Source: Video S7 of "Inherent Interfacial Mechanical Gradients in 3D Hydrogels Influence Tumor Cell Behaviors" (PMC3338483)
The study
The authors embed OSU-2 cells, glioblastoma multiforme cells isolated from a patient's brain tumor, in 3D Matrigel hydrogels (about 2 mm thick) supported on rigid glass. They compare cell shape, spreading, actin organization and migration at different heights in the gel, at several Matrigel concentrations.

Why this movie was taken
It is one of a set filmed at a low or a high plane in gels of 40, 55, 70 or 85% v/v Matrigel. This one is the low plane (less than about 50 µm) in 85% Matrigel. Height is counted from the first plane where cells are seen, which may not be the glass itself. Cells were pre-labeled with Cell Tracker Green CMFDA (green, marks whole cells), shown over a grey transmitted-light image. Single panel, confocal microscope, 37°C and 5% CO2. Filming began about 16 h after embedding, one image every 20 min for 12 h (36 frames in this file). Gel swelling was corrected by aligning frames in most cases. No clock or scale bar is visible in the frames supplied.

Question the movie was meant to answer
What shapes do cells at this gel position take over time, and how, if at all, do they move?

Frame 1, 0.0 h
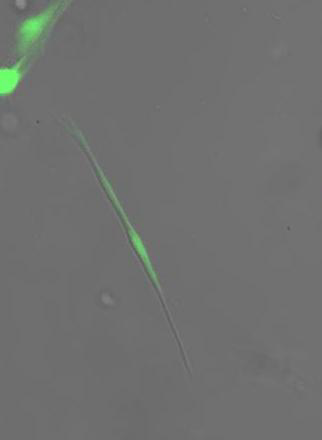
These are patient-derived glioblastoma cells living in Matrigel, a laminin- and collagen IV-rich basement-membrane gel whose mesh is much finer than a cell body. In other work, glioma cells grip such matrix through integrins, push out actin-driven protrusions, and use myosin II contraction to bring the nucleus and rear along; to advance they must squeeze through the mesh, degrade it, or follow an interface. Near the glass, cells may also feel the rigid support through the soft gel. The experiment asks which shapes and modes of movement this position permits in the densest gel.

About 16 h after embedding, the central cell is already strongly polarized: a slim spindle body, where the CMFDA-labelled cytoplasm is thickest, carries a long process at each end. The process pointing toward the neighbouring cells is thicker, holds more labelled cytoplasm and frays into several fine branches, as an exploring leading end would. The opposite process tapers to a single thread with almost no detectable dye, probably because it holds so little cytoplasm. I would guess that the branched end leads, but one frame cannot show direction. The neighbours are plumper, one rounded with a short extension and one elongated and blurred, probably lying partly outside the focal plane.

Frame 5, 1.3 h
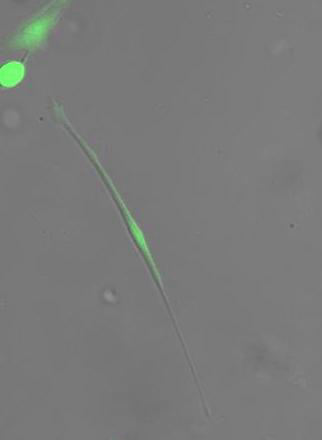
The central cell is lengthening at both ends while its body barely moves, so it is stretching and probing the gel more than migrating. Its branched process advances only modestly, but its tip is remodelled quickly. By 1.0 h it has forked, and by 1.3 h the side branch has become the main process, ending in a small splayed tip, while the other arm is gone and a slight bulge marks the fork. This looks like branch selection, probably with actin growth and adhesion sustaining one arm while the other is withdrawn.

The thin opposite process grows further, extending steadily after 0.3 h. It is therefore not simply a passive tail, which weakens my guess that the branched end alone leads, although part of it could have come into focus.

The compact neighbour has drawn in its broad extension and become a smooth oval connected to a fine thread. Loss of adhesion, contraction or pre-division rounding could explain this; no division is visible.

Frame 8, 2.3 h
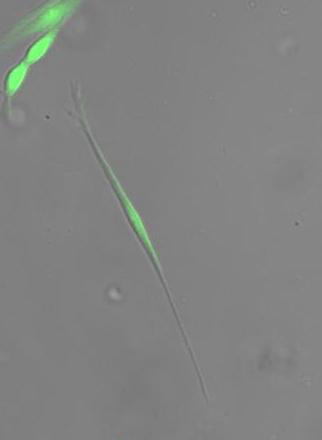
The compact neighbour divides, so of the explanations I offered for its rounding, pre-division rounding is now the best supported. It begins to lose its oval outline by 1.7 h, is cleaved into two lobes by 2.0 h, and by 2.3 h has become two similar-sized, brightly CMFDA-labelled spindles joined at a narrow neck. An actomyosin ring probably made the cleft; final separation is not shown. The daughters elongate along the line of the fine thread, one with a new outer process. In other cells, fibres retained during rounding orient division and guide respreading, which may apply here. Dense gel evidently does not prevent this cycle.

The central cell now shows a modest net shift: its body advances toward the branched end, while the opposite thread shortens until 2.0 h, then partly re-extends. This strengthens the case that the branched end leads. Its fine prongs keep forking and swing to a new heading, suggesting continued probing before the cell commits to a path.

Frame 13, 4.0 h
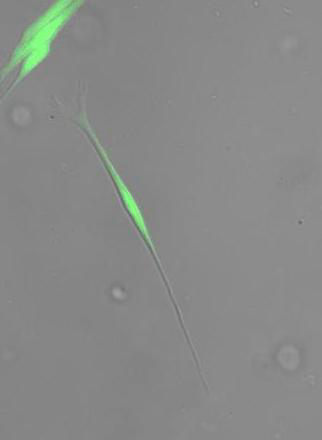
The central cell keeps testing directions at its leading end while its body slowly follows. At 2.7 h both ends draw in together, shortening the cell by roughly a sixth; this may be a pulse of cell-wide contraction, although focus may contribute. The front re-extends within 20 min and changes from two prongs at 3.0 h to a nearly single process at 3.3 h and a wide fan of fine branches by 4.0 h, with CMFDA-labelled cytoplasm filling the fan's base. These branches gain no net ground over their 2.3 h reach, so protrusion is probably not the limiting step; secure grip or passage through the dense mesh may be. The body still shifts modestly toward the fan, shortening the leading process, consistent with actomyosin traction. The rear thread recovers more slowly and is clearly visible farther out again only by 4.0 h, so the rear does not release cleanly.

The daughters separate along their shared axis at 2.7 h, still linked by a thin strand. The outer daughter then lengthens its far process while its body draws back toward its sister and the neighbour. By 4.0 h they form a crowded, aligned bundle; overlap in depth hides whether they touch or have completed abscission.

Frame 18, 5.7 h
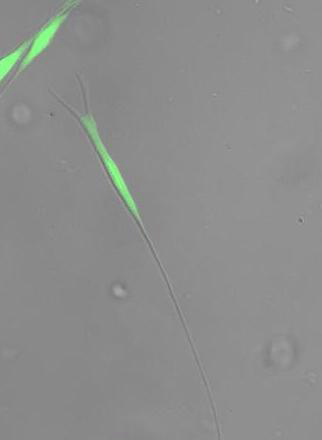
The central cell's body now moves forward faster than its tips do, so it is closing up on its own leading end, as expected if it pulls itself forward on gripped branches. The fan collapses to one dominant branch by 4.3 h, and its dye-filled base draws back. It forks again and by 5.7 h has two long prongs, with CMFDA-labelled cytoplasm advancing into a broad wedge at the fork. The body moves early, nearly pauses, then moves again after 5.3 h, suggesting cycles of grip and contraction.

The rear thread's tip extends steadily away from the body until it leaves the field. A passively trailing tail would not do this, so the thread is probably growing, though more of it may have come into focus.

In the bundle, one cell slides outward past another, which shifts the opposite way later. Neighbours may be serving as tracks, or sharing a loosened path through the gel; I cannot assign sister identities.

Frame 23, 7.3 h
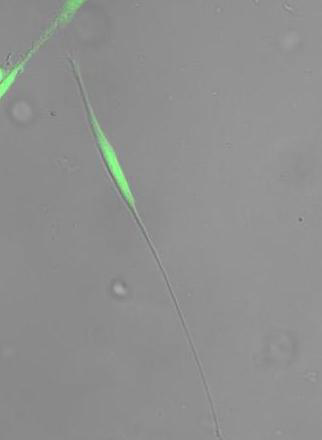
The central cell commits to one path but loses ground, then recovers it. By 6.0 h one of its two prongs is gone, and the CMFDA-labelled cytoplasm that filled the fork has begun to drain back; by 6.3-6.7 h the body is more compact and has slipped back by about 4% of the cell's starting length. Losing one front anchor may have let tension from the rear pull it back, and cytoplasm at a fork clearly does not guarantee passage. The surviving tip begins to creep outward by 6.7 h. By 7.0 h tip, labelled cytoplasm and body all move forward together, and by 7.3 h the body is only slightly ahead of its 6.0 h position. This fits new grip followed by myosin-driven pulling, but images 20 min apart barely separate the steps. The rear thread still crosses the field edge on an unchanged path, so any release has not reached the visible part; its tip is hidden.

In the bundle, the cell nearer the central cell, which had been shifting away from its partner, reverses and follows that partner out of view along the same line, leaving a thin strand behind. By 7.0-7.3 h labelled material spreads along that strand and a broad labelled process or cell enters from the far side. This strengthens the shared-track idea, though its owner is uncertain.

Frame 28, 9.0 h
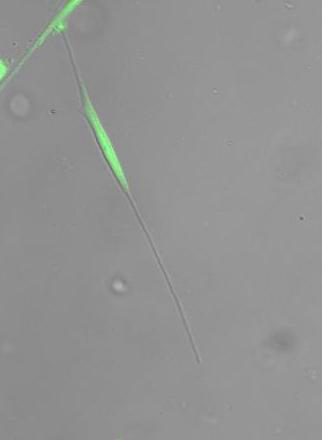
The central cell reaches its neighbours, and its rear is now visibly withdrawing. Its leading process lengthens until about 8.0 h, when the tip meets the labelled process lying along the shared track, and it stays there while a small CMFDA-labelled knot forms at the junction. Touching is likely, but overlap in depth is possible.

By 8.0 h the rear tip has come back into the field, and it then withdraws steadily. The thread slides back along its own curved path, which does not shift or straighten, as if it lay in a channel in the gel. From 8.0 to 9.0 h the body advances at about its usual pace, but less than a fifth as far as the rear tip withdraws, so the cell is mainly shortening. I would guess that the new grip lets contraction overcome the rear adhesions; however, the tip was out of view before 8.0 h, so its release may have begun before contact. The leading process thins and loses visible dye while cytoplasm stops at a blunt shoulder, supporting the bulky body as the slow step. A short spur there at 8.7 h is mostly gone by 9.0 h.

In the bundle, the entering process narrows as it extends along the former strand, reinforcing the track idea.

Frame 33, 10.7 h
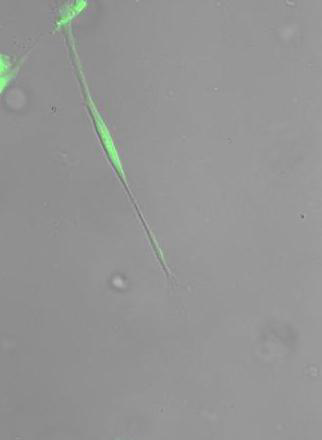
The central cell keeps reeling in its rear without a matching advance, so it is shortening rather than migrating. Its rear thread withdraws steadily until about 10.3 h, while the body, after a slight early gain, makes no net progress and the front stays anchored at the junction. Slow, continuous withdrawal fits progressive adhesion release and cortical contraction better than an elastic snap. The withdrawal then slows sharply: the rear tip thickens, gains CMFDA-labelled cytoplasm and frays into fine filaments. Retracted material may be piling up there and leaving retraction fibres, or the tip may be regripping and probing again.

Labelled cytoplasm also refills the leading process by 10.7 h, as it did when the body moved forward at 7.0-7.3 h, though no advance has followed yet.

The neighbour's process withdraws along the shared track by 9.7 h, leaving a ruffled, blunt end at the junction. The central cell's tip remains there, which strengthens the case for contact. By 10.7 h another neighbour sends a process along the vacated line, again suggesting a reusable path.

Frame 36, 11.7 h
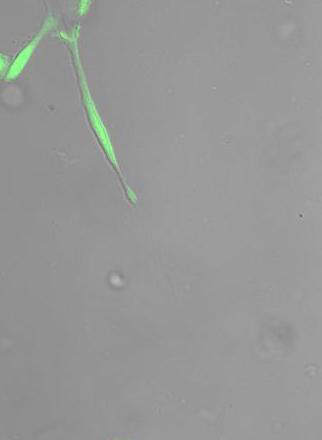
The central cell completes most of its rear release while its body advances again, by about 5-6% of the cell's starting length in an hour, close to the pace of its earlier advances. The refilled leading process therefore did precede an advance. The rear thread holds nearly still until 11.0 h, then shortens faster and faster, gathering CMFDA-labelled cytoplasm into a compact terminal bulb. The rear therefore did not regrip for long; piled-up, retracted material is the better reading. Acceleration suggests the last adhesions failed under contraction.

The front is pulled back about as far as the body advances, as the upper neighbour withdraws. By 11.0 h a thin labelled bridge spans them; by 11.7 h a gap separates them and two short labelled arms remain at the central cell's tip. These arms are much brighter than its own leading process, so they may include material left by the neighbour. Any contact was probably temporary, and the cell is shortening from both ends.

The other neighbour's whole body follows its process along the vacated line, outpacing the central cell's body. This strengthens the track idea: a used path may offer less resistance than fresh gel, although some of it may have come into focus.

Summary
These glioblastoma cells move by holding a spindle shape, probing with fine branches and drawing a bulky body after them. Integrin grip, actin growth and myosin pulling are the probable machinery, but none is imaged. At 0 h the central cell already has a branched process and an opposite thin thread. Until about 4 h its front forks and reselects branches while the body creeps forward; at 2.7 h both ends briefly draw in together. From 4.3 to 5.7 h the body closes on the front, yet the rear thread grows out of the field. After one front branch is lost the body slips back; at 7.0-7.3 h tip, dye-labelled cytoplasm and body move forward together, mainly regaining lost ground. The front reaches the neighbours near 8 h, when the rear tip also comes back into view, withdrawing along its own path. The body halts from 9.0 to 10.7 h, then advances again. By 11.7 h the rear is a short, bulbed stub, the front has separated, and the cell is about 60% of its starting length. Meanwhile a neighbour rounds and divides (1.3–2.3 h), and neighbouring cells shuttle along one line.

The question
The movie answers partly. At this low plane in 85% Matrigel, the cells are mainly elongated spindles with long, thin processes; rounding is seen before division. They do move: relative to nearby debris, the central cell's body advances toward its branched end by about 40% of its initial tip-to-tip length (compare 0, 5.7, 9.0 and 11.7 h). Movement is slow, intermittent and mesenchymal-like, with protrusion, body advance, slips backward and late rear release. Neighbours slide back and forth along a line. Only one cell is followed in full, without a scale bar, and depth is uncertain. In the companion high-plane film at 85%, two cells lose their processes, become compact or round and barely travel, while a low-plane cell at 40% is a long, branched spindle like this one. That points to position more than gel concentration, but so few cells cannot separate height, stiffness, the glass and cell health.

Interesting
1. The rear thread grows while the body advances away from it (clear at 5.0-5.7 h), then slides back along an unchanged curved path, seen from 8.0 h as the front meets its neighbours. The rear may be a second probing end that loses a tug-of-war. Its growth is fairly certain, though focus may contribute; the link to contact is a guess, because the tip was out of view beforehand and withdrawal may have started earlier. Test with a wider field, z-stacks, actin and adhesion reporters, and laser cutting of either end.

2. Neighbours repeatedly use one line, and a cell body follows a process along it by 11.7 h. Cells may leave a loosened or aligned path. Repeated use is fairly certain, the cause is not. Test with fluorescent matrix, protease inhibitors, and ablation of the first cell.

3. A cell divides in dense gel, and its daughters elongate along a pre-existing thread (2.3 h). Division is near certain; guidance by the thread is tentative, from one event. In other cells, retraction fibres guide spindle positioning (PMC7614879). Test with chromatin and membrane markers across many divisions, cutting the thread before cleavage.

